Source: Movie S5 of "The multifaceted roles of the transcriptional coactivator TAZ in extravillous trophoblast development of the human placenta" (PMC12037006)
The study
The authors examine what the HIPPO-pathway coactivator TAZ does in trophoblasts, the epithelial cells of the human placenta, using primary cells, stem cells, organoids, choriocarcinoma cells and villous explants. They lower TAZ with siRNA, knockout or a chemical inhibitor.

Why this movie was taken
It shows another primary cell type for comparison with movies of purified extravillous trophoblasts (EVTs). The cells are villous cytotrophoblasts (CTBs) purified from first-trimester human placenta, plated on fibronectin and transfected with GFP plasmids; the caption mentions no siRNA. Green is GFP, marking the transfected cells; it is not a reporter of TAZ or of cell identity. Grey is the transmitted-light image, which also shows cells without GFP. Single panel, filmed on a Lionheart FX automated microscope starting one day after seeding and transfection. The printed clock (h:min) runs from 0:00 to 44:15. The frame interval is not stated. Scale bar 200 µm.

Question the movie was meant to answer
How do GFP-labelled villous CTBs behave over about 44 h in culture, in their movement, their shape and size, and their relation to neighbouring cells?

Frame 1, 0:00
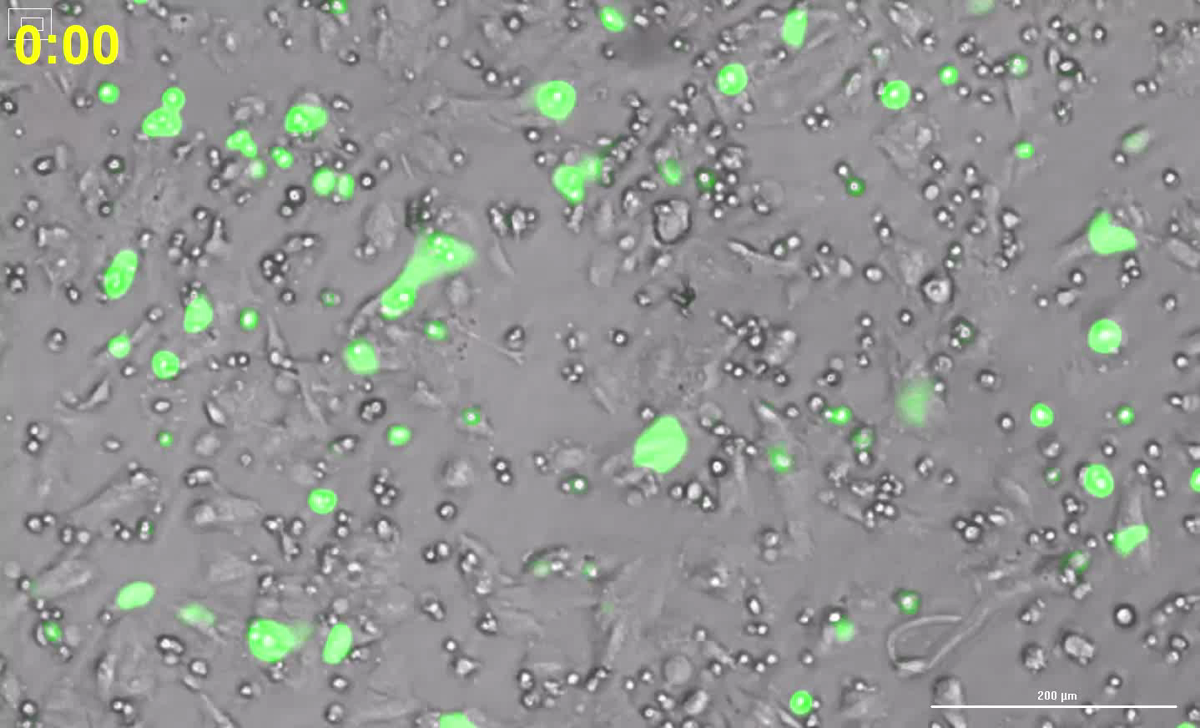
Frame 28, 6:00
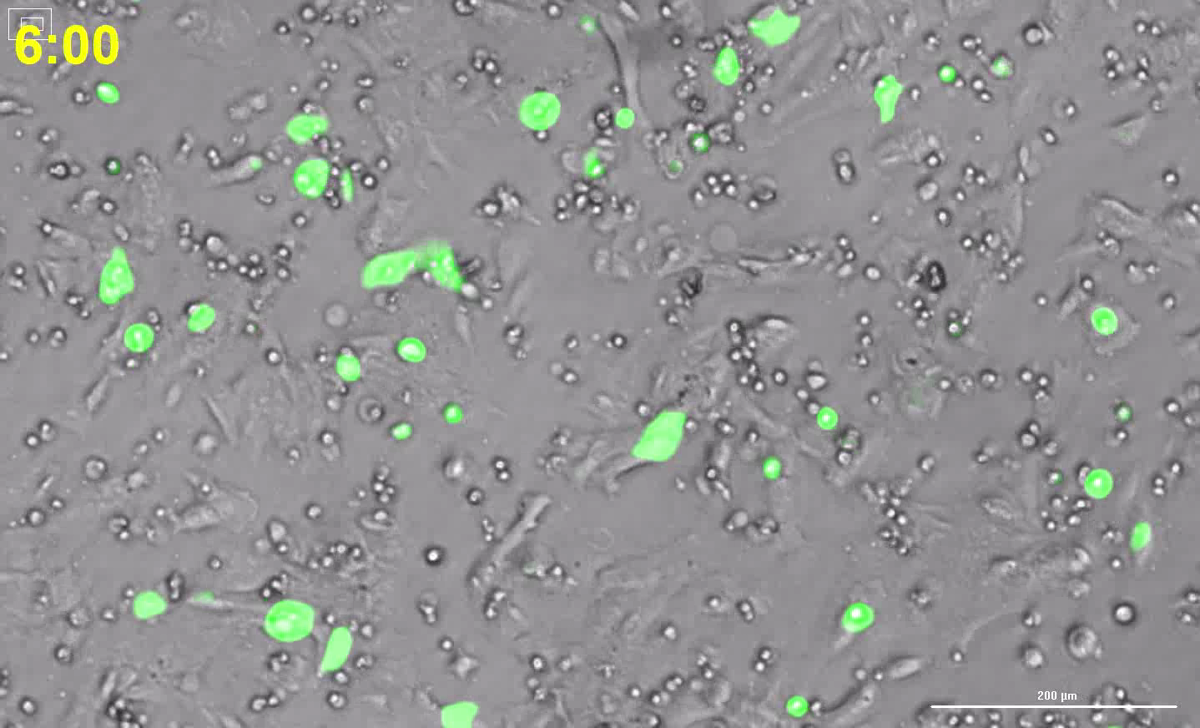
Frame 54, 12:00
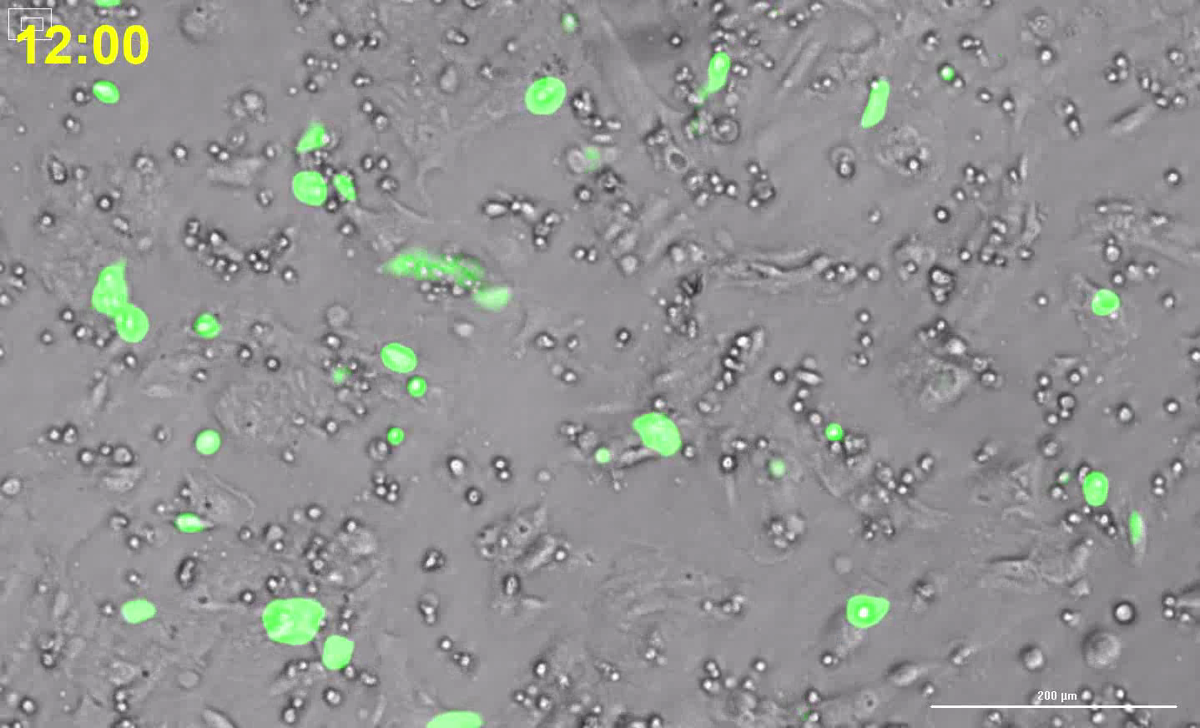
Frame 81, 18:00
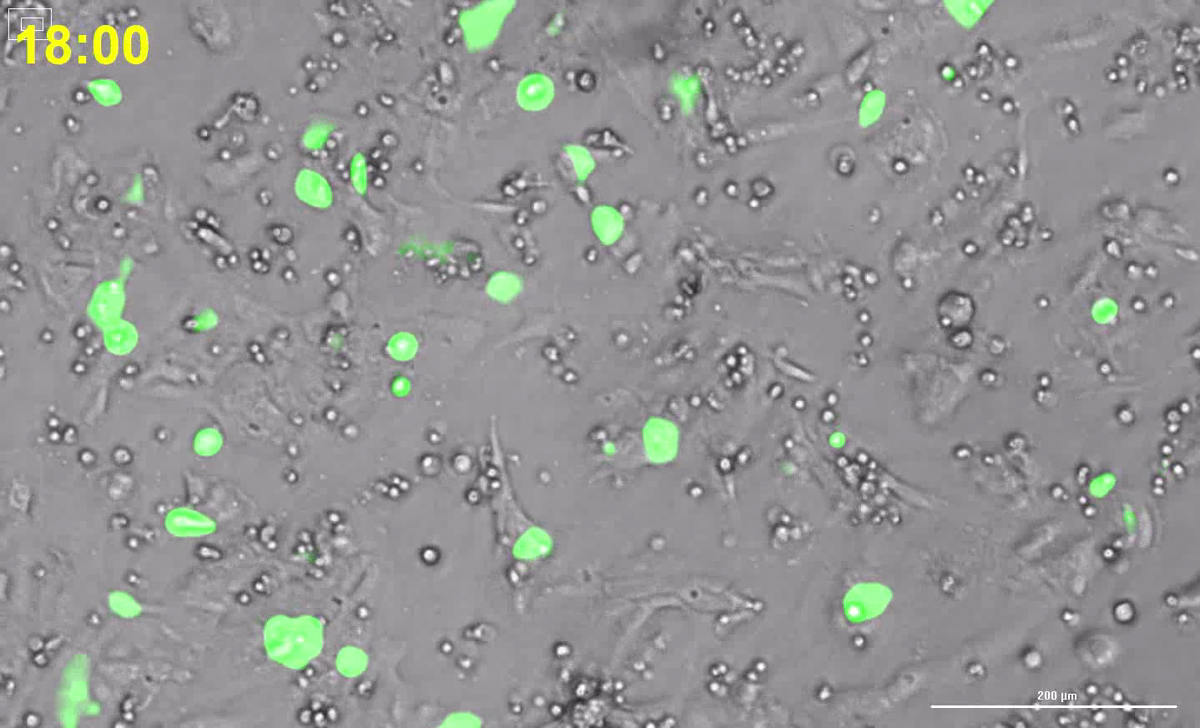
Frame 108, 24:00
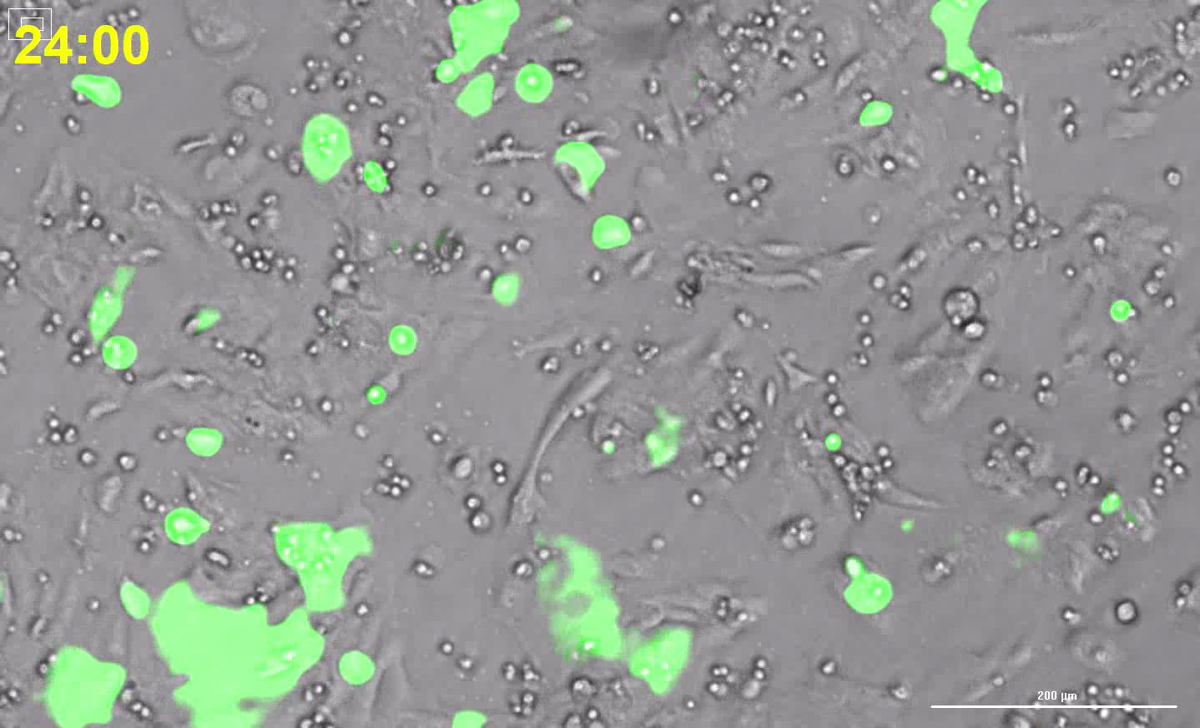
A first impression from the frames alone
A cell may lose its GFP yet stay attached for many hours, with label later returning at its tip. A hazy GFP patch at 0:00 fades steadily to a trace by about 7:30-12:00. At nearly the same place, transmitted light shows a broad flat cell with only faint label at 9:45-12:00. That cell then persists without visible GFP to about 30:00. At 29:15 a small GFP spot appears at its lower end and becomes a stable block-shaped cell, while the flat cell narrows and retracts by about 33:45-36:45. If the patch and the flat cell are the same cell, GFP loss here is not death, so the notes' frequent 'death or detachment' reading of fading cells may be too quick. Possible causes are plasmid loss, GFP diluted by fusion into a larger partner, or expression shutdown. The hazy start could instead be an out-of-focus floating cell above an unrelated flat cell.

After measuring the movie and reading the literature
Faint cell fades; a neighbour turns green later
One weakly green placental cell fades from view in about seven hours while a flat cell stays attached at that spot, and the green that appears there a day later is confined to a small sharp-edged block that is probably a second cell.

The first reader saw a hazy green patch fade over a flat trophoblast that stayed in place, and green later appear at that cell's tip. The fade and the persistence are real. The "return" is probably another cell. All of this rests on one patch, one flat cell and one return, in a clipped, compressed overlay with no focus series and no viability, membrane or nuclear marker.

The patch at right-centre loses its displayed GFP in about 7.5 h, in place, with shrinking area. A flat body at the same site stays for more than 20 h, without visible green from frame 63 to 130. Grey-image matching exceeds chance throughout but is weak at the start, where the green overlay hides the cell. The patch is also the blurriest of 53 objects and misses the flat cell's right flank. One fading cell is my preferred reading, at about 70%; a floating cell above it remains possible.

Do fading cells always die? No: among 6 gradually fading S5 objects I inspected, 2 remain as flat cells, including a clear spindle cell at (1134,142); 1 stays as a small round body, 1 breaks up and 2 are unreadable. In S4 one evenly labelled flat cell fades within about 4.5 h while still crawling, and a dim round cell fades and stays attached. So fading goes with both outcomes, and the reader's caution is fair. No rate can be given.

The cause is untested. The dimmest objects are mostly lost early in all three GFP movies, but many of them move or are background. In the target's own brightness class only 7/14 objects are lost by 7:30 in S5, 5/11 in S4 and 0/2 in S3. A common fall, such as uniform bleaching, therefore does not fully explain this cell. Dilution by fusion is disfavoured because the signal contracts.

The later green begins at 29:15 as a small spot on the flat cell's margin and becomes a sharp-edged block. For 3.75 h the flat cell's upper body shows no displayed green while the block brightens. Free GFP should fill a continuous cell, so the block is most likely a neighbour; a sealed-off fragment is not excluded. The region reads slightly green only after the block has expanded beside it.

The paper describes these cells as little-migrating and syncytium-forming and does not mention fading. Figs. S5 and 5 show the experiment without comment on it. GFP loss from live cells by bleaching and from dying cells by leakage are both known. What is left is a caution for scoring fates from this movie.

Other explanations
1. Out-of-focus floating or loosely attached cell above an unrelated flat cell: about 25%. For: widest edge of 53 objects; label covers only part of the flat cell. Against: in place for 7 h, smooth fade, no matching round shadow in grey. No focus series to decide.
2. Fusion dilution: under 5%. For: fusion is common in this culture. Against: the green area shrinks. Very thin spread under the display floor is not excluded.
3. Bleaching versus expression shutdown or plasmid loss: not separable. That about half of similar-brightness S5 objects (7/14) stay labelled argues against uniform bleaching as the only cause.
4. Death or leakage: about 10%. The flat body lasts over 20 h, but attachment is not viability. Fading does accompany break-up elsewhere: S5 (907,601); and granular, dead-looking S4 bodies (992,509) and (634,97) also lose green.
5. Block is the old cell re-expressing, or a sealed-off fragment of it: about 20%. For: it appears inside or at the former outline, and the flat cell recedes as it grows. Against: the body stays without displayed green for 3.75 h.
6. Global focus or brightness change: unlikely; grey sharpness 67-75 and median 147.5 through the fade.

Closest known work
Nearest opened: PMC3528736: medium riboflavin and pyridoxal speed EGFP bleaching in live cells. Same: green can be lost from a living cell. Differs: strong light, seconds to minutes, other cells; it does not establish bleaching here.
PMC6100089 (opened): GFP as a viability signal; loss at the end point of death attributed mainly to leakage. This is the reading the first reader questions.
PMC5775383 (opened): single transiently transfected cells differ in GFP kinetics; signals mostly rise; episomal DNA lost over divisions.
PMC2830169 (opened): pmaxGFP nucleofection of primary cells scored at 48 h; no single-cell fading.
PMC12037006 (source, opened): no report of fading.
Left as new: only the anecdote in this cell type (2 clear flat cells in S5, 2 cells in S4). Abstract hits only: PMC7871415, PMC5297248.

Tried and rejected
My first draft explained the fade by a movie-wide fall of the dimmest objects, using fixed windows (14/16, 95/103 and 26/33 below 20% by 7:30). Rejected as sufficient: windows count moving cells as lost; the target belongs to the next brightness class, in which fixed-window losses are 10/17 (S5), 0/2 (S3) and 4/11 (S4), and tracked losses 7/14, 0/2 and 5/11. Bright objects are also not all stable: fixed-window losses 12/40, 5/16 and 1/3, tracked 7/37, 1/15 and 0/3. My draft also said S4's untransfected-looking round cells then lose their green; some stay dark green to frame 53, so that is withdrawn.
Also rejected: fusion dilution (area shrinks); focus drift; the drop at 5:15 as biology (keyframe); the 8-level trace as firm proof of identity. Overlap tracking merges neighbours in places (S4 (1003,132) and (984,178) become one track), so counts are approximate. S1 and S2 not opened: captions mention no GFP.

